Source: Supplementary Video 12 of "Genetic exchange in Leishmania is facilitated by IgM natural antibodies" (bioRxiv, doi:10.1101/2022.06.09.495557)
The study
The authors ask whether factors in host blood, in particular IgM antibodies, affect how Leishmania parasites interact and exchange genes, in culture and inside the sand fly gut.

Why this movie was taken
It is the third example ("Event 3") of parasites in a sand fly midgut dissected 24 hours after the fly took a second, uninfected blood meal containing IgM (500 µg/mL). In the main experiments the flies are Lutzomyia longipalpis, the parasites are L. major and the second meal is given six days after the infecting one; the caption does not repeat these details or name the parasite line. No fluorescent marker is described for this video; colours are those of the transmitted-light image. The caption says partially digested red blood cells are visible. The methods say midgut videos were taken with a phone camera on a microscope eyepiece. Single panel, with black borders at the sides. No clock is seen in the first and last frames, and the frame interval is not given. Scale bar 50 µm. The caption mentions arrows, which were added by the authors.

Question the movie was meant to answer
How are the parasites arranged in the midgut at this time after the blood meal, and does that arrangement change during the clip?

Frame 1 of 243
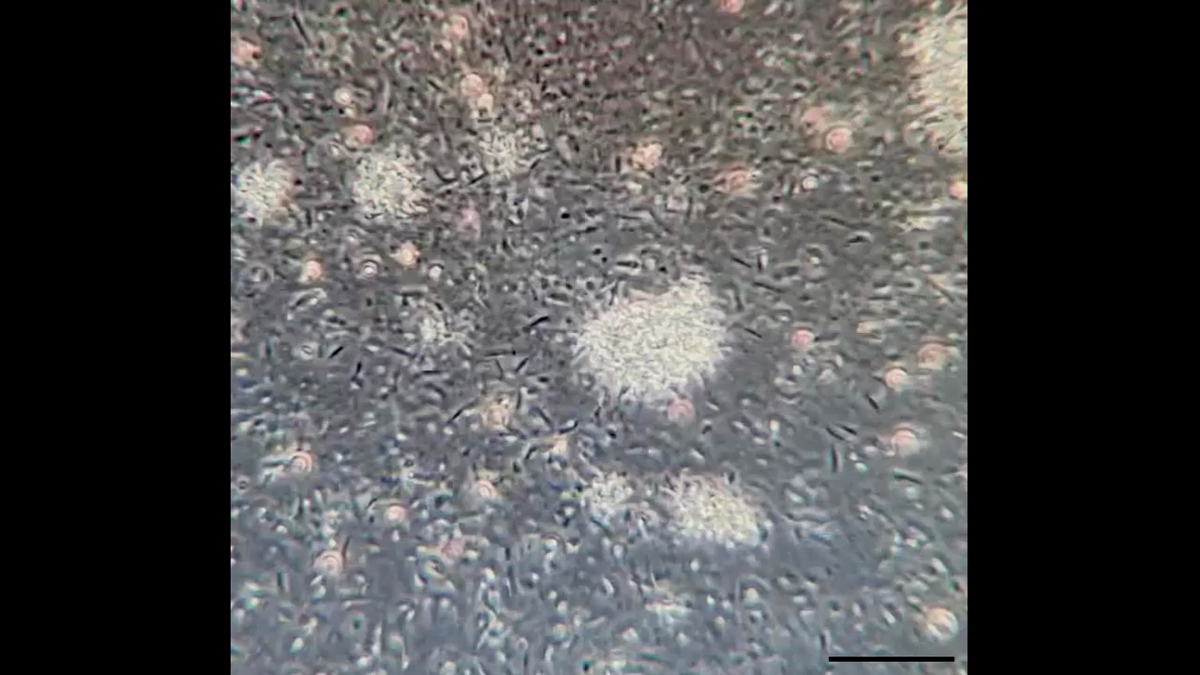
The Leishmania promastigotes in this fly's midgut exist in two arrangements at once: a dense population of single cells, and tightly packed clumps among them. Promastigotes are the flagellated, extracellular stage. They normally swim by a beating flagellum at the front end, multiply in the gut lumen, attach to its lining, and mature into forms the fly injects when it bites. A second blood meal bathes this established population in fresh serum proteins. Here these include IgM, whose (usually five) paired binding arms could bridge surface sugars on neighbouring cells. The study asks whether such contact brings parasites close enough to exchange genes.

Slender single promastigotes fill the spaces between clumps. The largest whole clump, roughly 60 µm across, has a packed core and a fringe of thin projections, probably cell bodies and flagella pointing outward; smaller clumps lie around it, and part of another large one enters at the edge. Rounded, pinkish red blood cells persist between parasites, so digestion of the meal is incomplete. They are mostly scattered, with one touching the main clump, so the clumps are built mainly of parasites. IgM crosslinking is a plausible cause, but parasites also form rosettes without it, and one still frame cannot show motility or how the clumps formed.

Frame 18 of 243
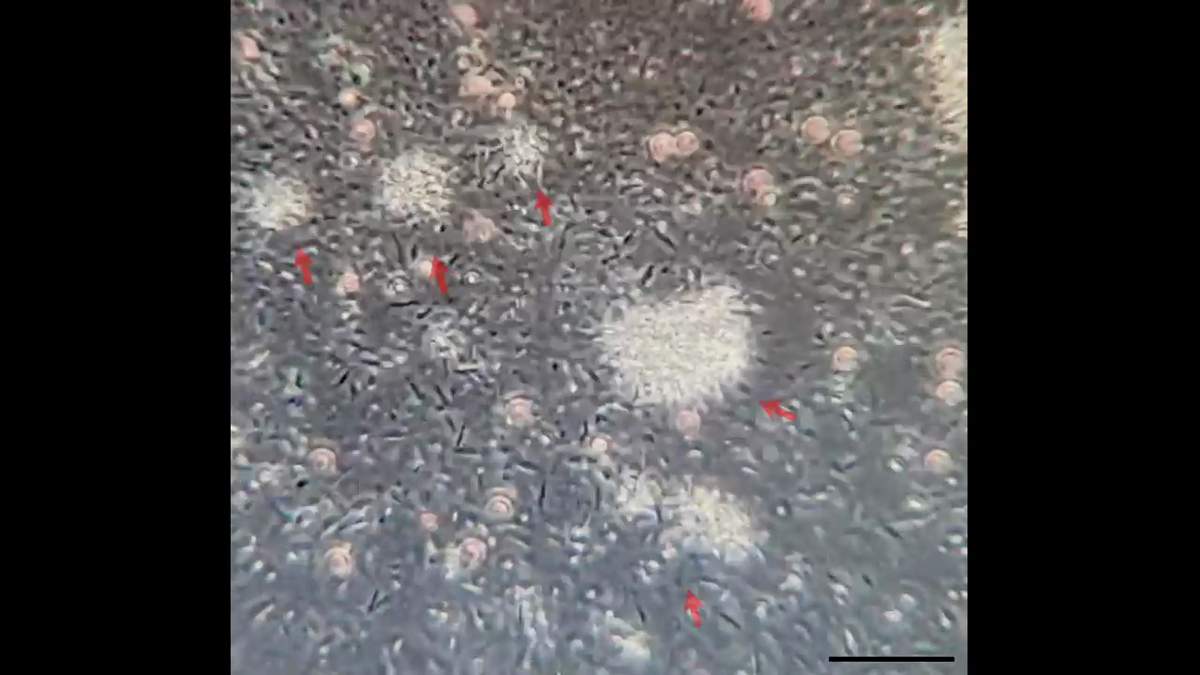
The clumps hold together as cohesive units while the single promastigotes around them keep rearranging. The main clump moves about 10 µm with its packed core and spiky fringe intact. Nearby red blood cells also drift, but by unequal amounts, so gut fluid is probably flowing in the dissected midgut in addition to any whole-field shift. The red cells remain traceable, whereas the pattern of slender parasites changes almost completely; this supports active swimming by many free promastigotes, although flagellar beating is not resolved.

Little visible exchange of parasites occurs between the clumps and the free population, which suggests strong cell-to-cell attachment. IgM bridges could provide it, but so could the parasites' own adhesion. The red cell beside the main clump lags behind it, so it is probably a neighbour and not firmly bound. Below, a small clump closes toward a larger one until they lie nearly edge to edge. Uneven drift could explain this approach, and fusion is not shown.

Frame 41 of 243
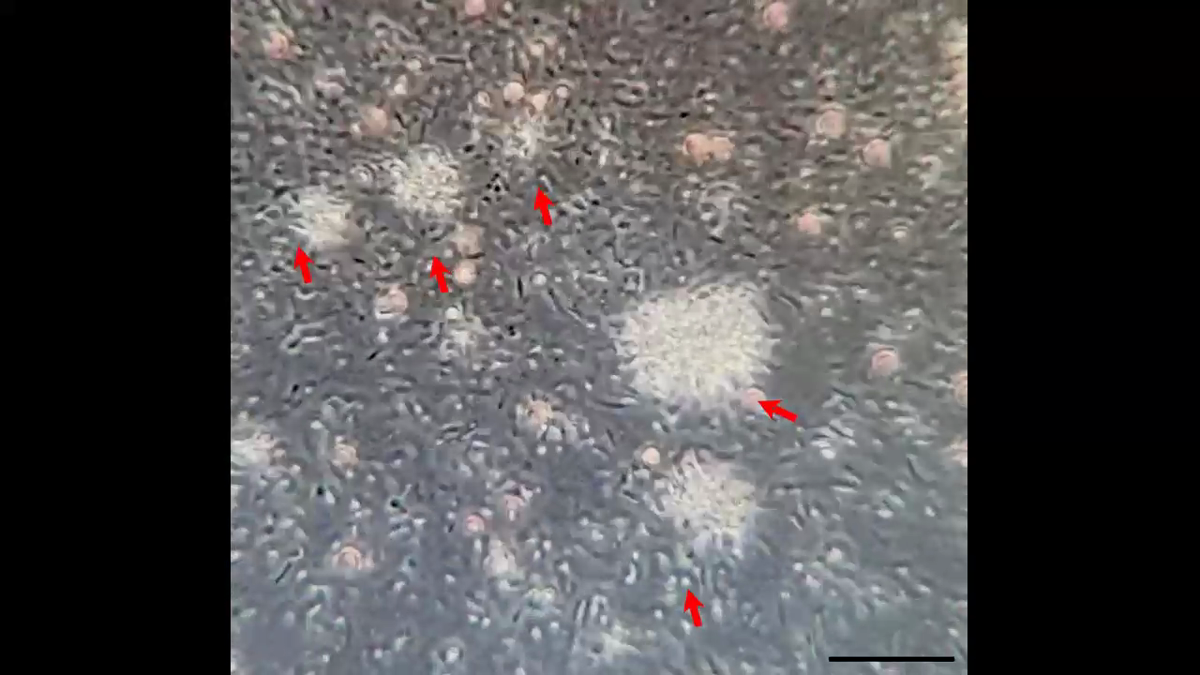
Two neighbouring clumps come together into a single compact mass. The small clump and the larger one below the main clump first form one elongated, continuous body, which then shortens from about 55 to 42 µm and rounds up. This goes beyond the edge-to-edge approach seen earlier and suggests that clumps can grow by joining. The mass covers nearly the same area as the two clumps did apart (about 960 against 1,010 µm²), so neither has slid far over the other, and the parasites have rearranged into a rounder shape without packing much more tightly. Sticky parasite surfaces, perhaps bridged by IgM, could hold the mass together; some turning in depth remains possible.

Uneven fluid drift probably drives such encounters. The leftmost clump travels nearly 20 µm alongside nearby red cells, while its neighbour moves only about 5 µm, so the gap between them narrows without contact. The red cell beside the main clump now overtakes it, sliding round its lower margin, which confirms that it is not firmly bound. The main clump stays intact, and free promastigotes keep rearranging around it. The uppermost small clump becomes fainter, but defocus could explain that as well as parasites leaving.

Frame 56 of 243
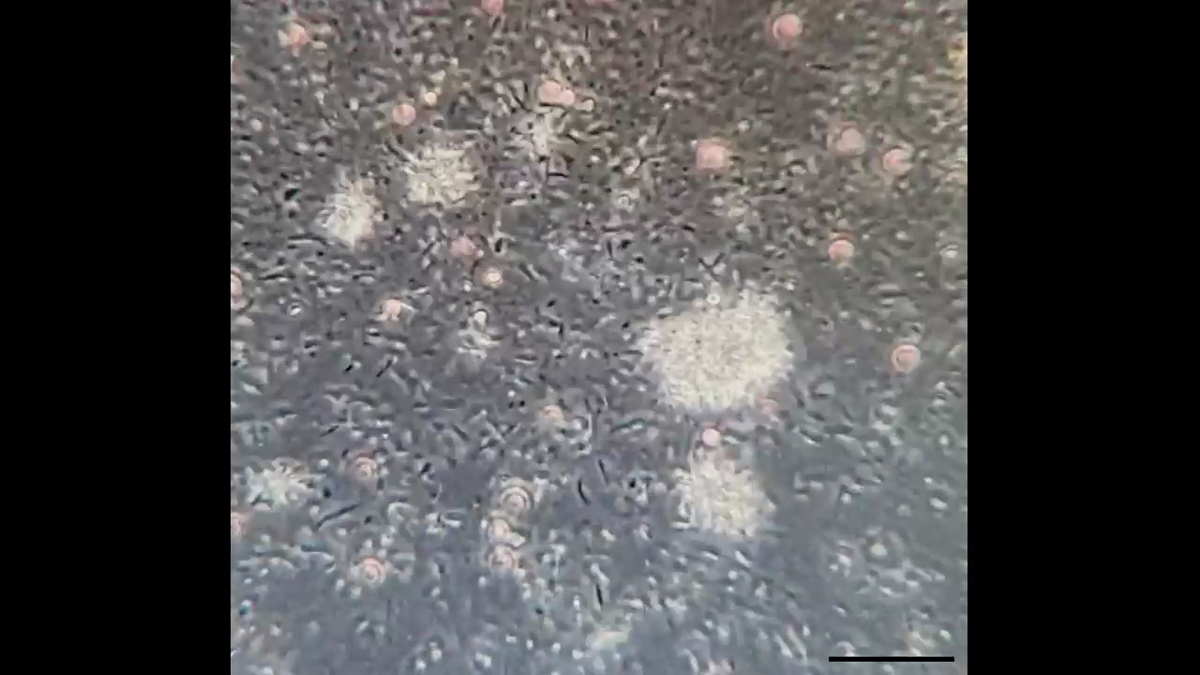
The joined clump below the main one stays a single body, which strengthens the case that two clumps merged. It remains about 40 µm long, its outline shifting between rounder and more elongated, so it is probably turning or being gently deformed while its parasites hold together. Adhesion therefore seems to outlast the contact, although IgM bridges and the parasites' own stickiness still cannot be told apart.

No further joining occurs. The leftmost clump narrows and lengthens, and the gap to its neighbour shrinks to roughly 10 µm, but free promastigotes still separate them. Most clumps and red cells share a drift of several micrometres, probably including movement of the whole field. Against this, one red cell slides over 20 µm along the joined clump's upper margin, then settles between it and the main clump and moves with them. Red cells can thus pass along a clump without being swept into it. The uppermost small clump persists, which argues against it dispersing.

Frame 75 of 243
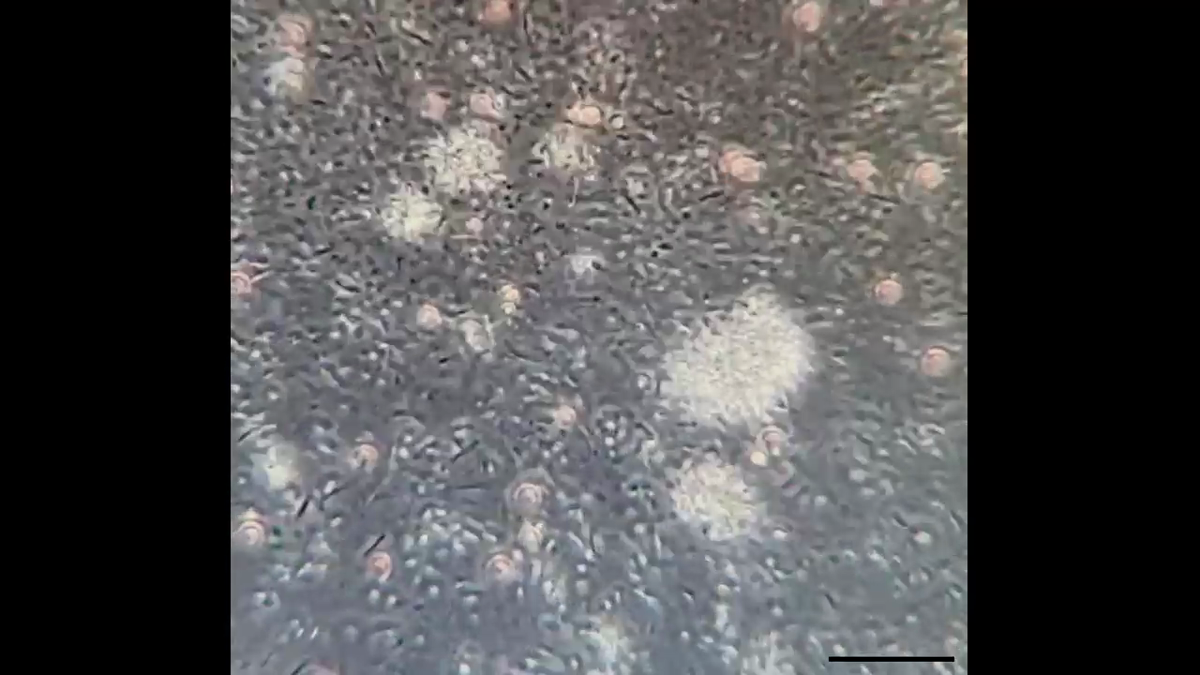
A second pair of clumps now meets: the leftmost clump catches up with its neighbour, and their fringes touch or nearly touch. It travels about 25 µm while the neighbour moves about 11 µm, closing the former 10 µm gap. Nearby red cells mostly drift the same way by unequal amounts, so fluid carrying clumps at different speeds probably drives the encounter, with no need for directed swimming. Two rounded cores remain distinct, so this is contact and not yet joining. Outward-pointing flagella and surface adhesion, perhaps through IgM, could hold them, but overlap in depth remains possible.

The joined clump below stays one compact body, about 37 µm long, again supporting a merger. It now covers about a fifth less area than its two parent clumps did together, so its parasites may be packing more closely, or it may be turning its long side into the depth of the gut. The main clump changes outline, probably by turning, but loses no visible pieces. The red cell that seemed settled between these two slides about 20 µm out toward another red cell, so its pause was not lasting attachment. The uppermost small clump is clearer again, so its fading was probably defocus.

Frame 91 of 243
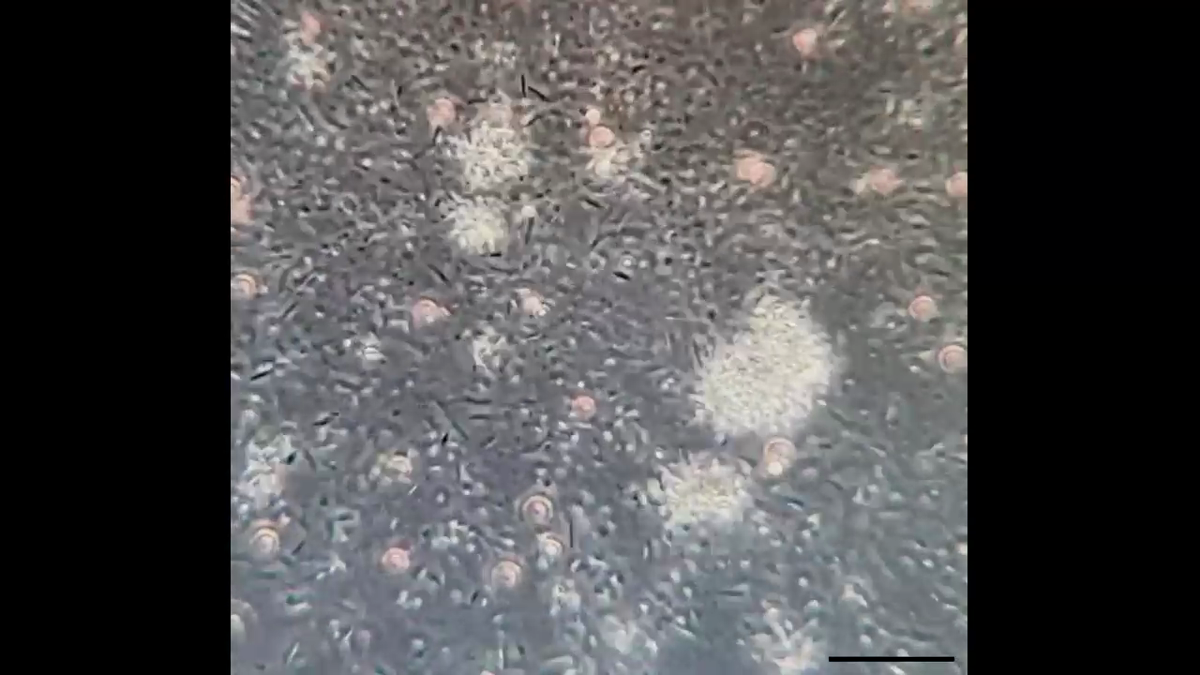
The second pair of clumps stays together without joining. The smaller clump swings about 27 µm, from the outer side of its neighbour to just below it, while the neighbour moves about 11 µm. Their centres stay roughly 28 µm apart and two cores remain distinct, with fringes touching or a few micrometres apart. Faster flow could simply be carrying the small clump round the larger one, or entangled flagella or sticky surfaces could be tethering it. If it now slides past, the encounter was not binding. Proximity alone has not produced the compaction seen in the first pair.

The main clump drifts about 11 µm one way and the joined clump about 5 µm the other, which most nearby red cells do not do, so local flow or different depths probably separate their paths. Both change outline yet stay cohesive, the joined clump broadening with a spiky fringe. A third small clump beside the pair looks smaller as a red cell slides over it, so overlap or defocus could explain this without parasite loss.

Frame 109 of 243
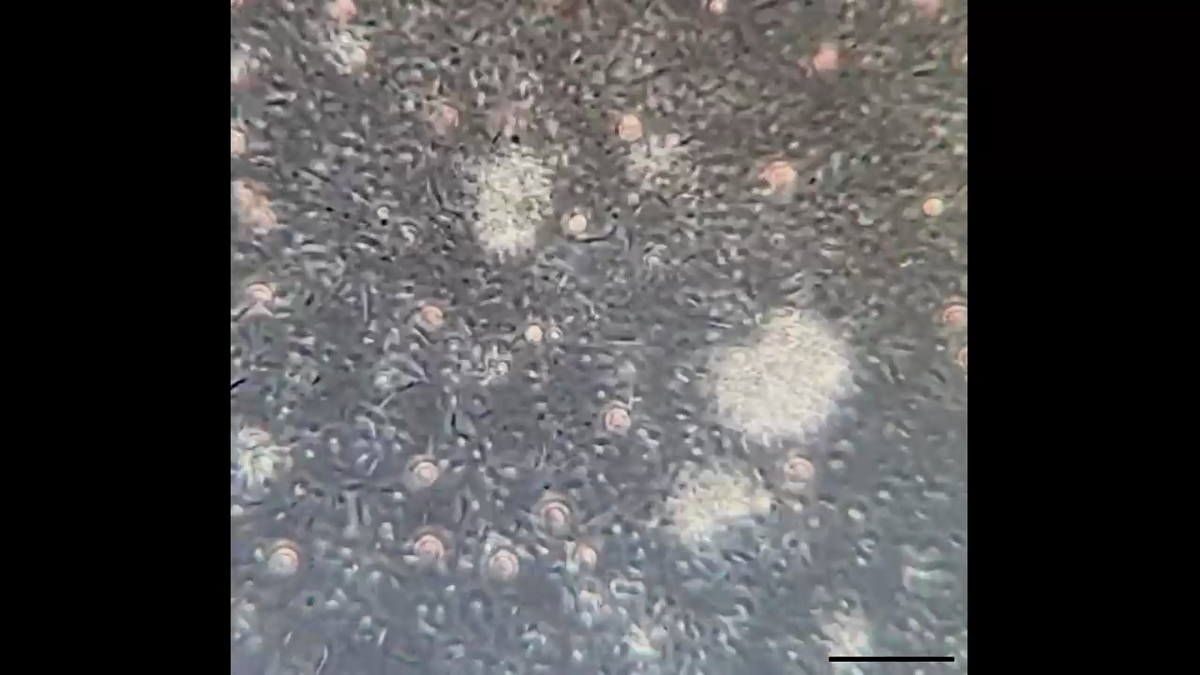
The second pair of clumps now joins, so merging is a repeatable behaviour of these aggregates. The two hold their centres about 30 µm apart until about frame 101, then close to about 17 µm within roughly five frames: the narrow gap fills, a waisted body forms, and one oval mass about 30 by 44 µm is left. As the gap closes, both clumps move toward each other, and the lower one reverses its slow drift away. A current carrying one clump into the other is therefore not the simplest explanation. Once their fringes interlock, new adhesive contacts, through IgM bridges or the parasites' own stickiness, or beating flagella, could draw the clumps together, although uneven flow could still press them from both sides. The mass covers nearly the area of the two clumps added together (about 1,000 µm²), so they have joined side by side, and overlap in depth is unlikely.

The main clump and the earlier joined clump drift together by 6–7 µm and remain separate and cohesive. The red cell over the third small clump slides clear, leaving a loose but persistent cluster; overlap therefore explains at least part of its earlier shrinkage.

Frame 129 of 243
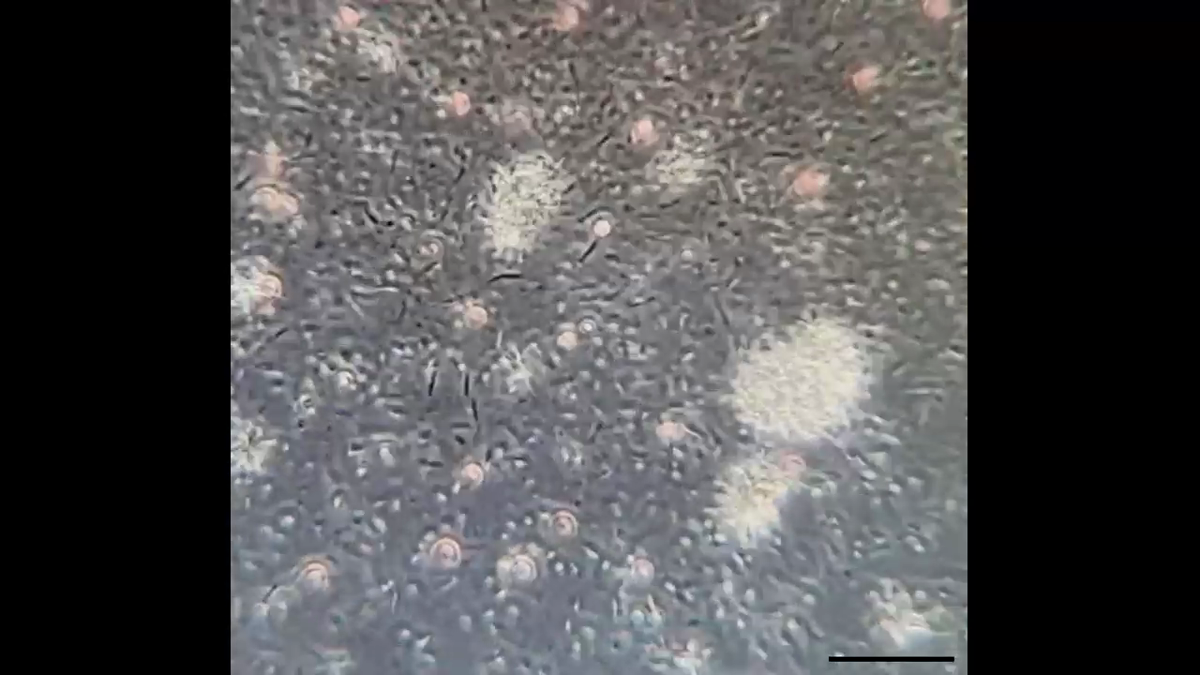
The joined clump now turns toward the main clump and closes on it, setting up a possible third encounter, but the two do not merge. It rotates as one body from nearly crosswise to upright while drifting about 15 µm, against 8 µm for the main clump. Their centres draw about 6 µm closer, and their fringes end only a few micrometres apart. Nearby red cells drift the same general way by roughly 3–22 µm, so uneven flow could turn the clump and narrow the gap without directed swimming.

One red cell breaks this pattern: it stops, shifts slightly back and ends against the joined clump's upper edge as the clump catches up. It also blurs, so it may lie at another depth, and binding is not shown.

The second joined pair stays one oval mass, with no second core reappearing as it drifts about 6 µm. That weakens chance overlap and supports a lasting merger, probably held by adhesion, though IgM's role remains unresolved.

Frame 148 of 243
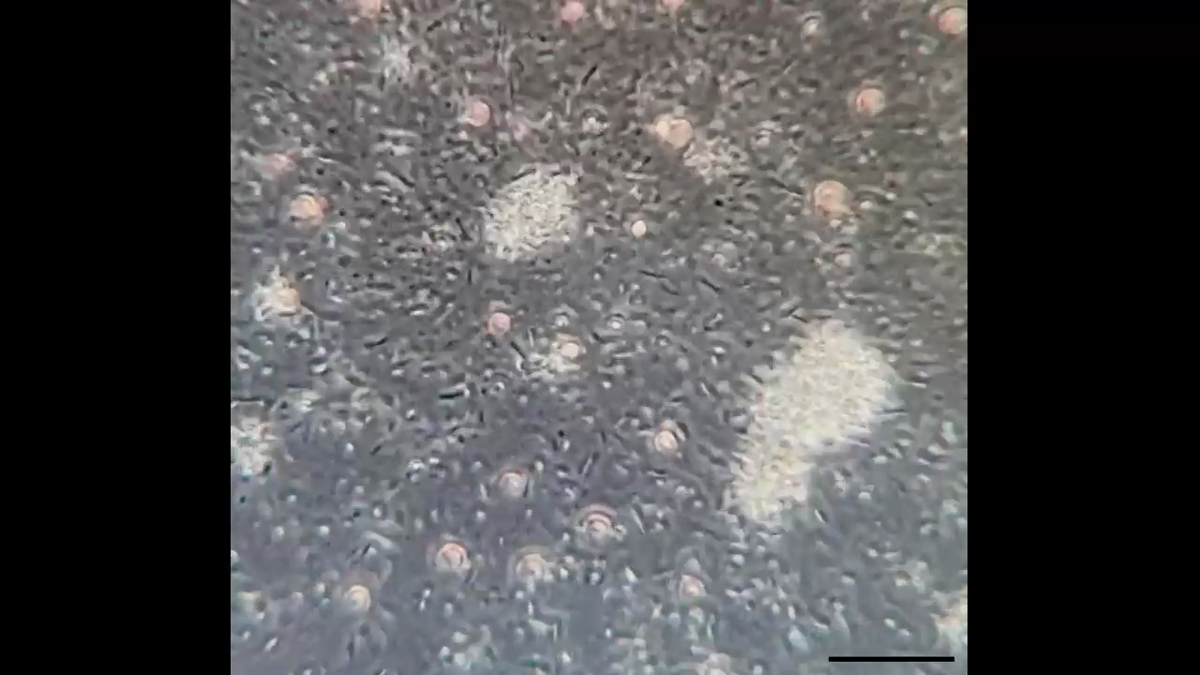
The main clump and the joined clump below it now become one continuous body, the third joining in this gut. Their fringes bridge the last few micrometres by about frame 136, then a waisted neck forms and broadens until the seam is only a notch. The mass is roughly 90 µm long and still elongated, so rounding up is incomplete. It covers about the sum of the two clumps' areas (about 2,900 µm²), which favours a side-to-side junction over one clump sliding across the other.

The lower clump does most of the moving, its far end drawing about 8 µm toward the main clump, while nearby red cells move sideways or slightly the other way. Flow probably brought the clumps together, but this last step could reflect new contacts pulling the fringes in, flagellar activity or rotation. IgM's role stays unresolved.

The red cell at the junction is not trapped in the seam. It slips down the outer flank of the lower clump, where a pinkish patch and a small bright round cell still show against the parasites. The second merged pair turns but stays a single oval, further supporting lasting cohesion. Elsewhere, the loose third clump drifts against a red cell without compacting, so its parasites probably adhere less tightly.

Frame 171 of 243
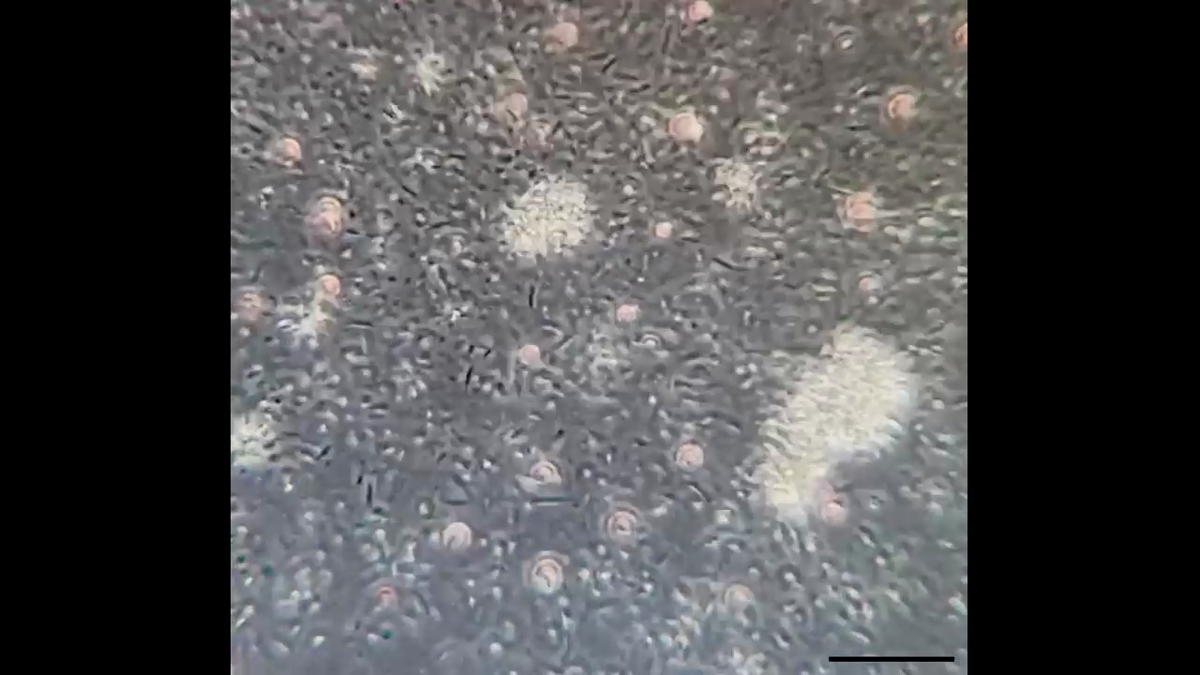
The newly merged clump keeps its hold as one body, but its parasites have not rearranged into a rounder mass. It shortens from about 90 to just over 80 µm soon after joining and then holds that length; its waist has filled along one side, while a notch remains on the other. The first pair rounded up over a similar span, so joining and rounding up seem to be separable steps. Probably more cells must exchange contacts in this larger mass, though viewing angle also affects its outline. The second merged pair now looks rounder, about 35 µm across, from either continued packing or turning.

A red cell comes clear beside the notch, with a second pinkish patch still partly hidden behind it. They are probably the cells that lay along the lower clump's flank, covered and not trapped, although they have stayed next to the clump as it drifted. Red cells also slide off or away from several small, loose clumps, while these persist as spiky, rosette-like clusters. Most objects share a drift of roughly 10 µm. Lasting cohesion is thus clearest among parasites, which fits parasite-specific adhesion, but shared drift can also keep red cells beside a clump; IgM's role remains untested here.

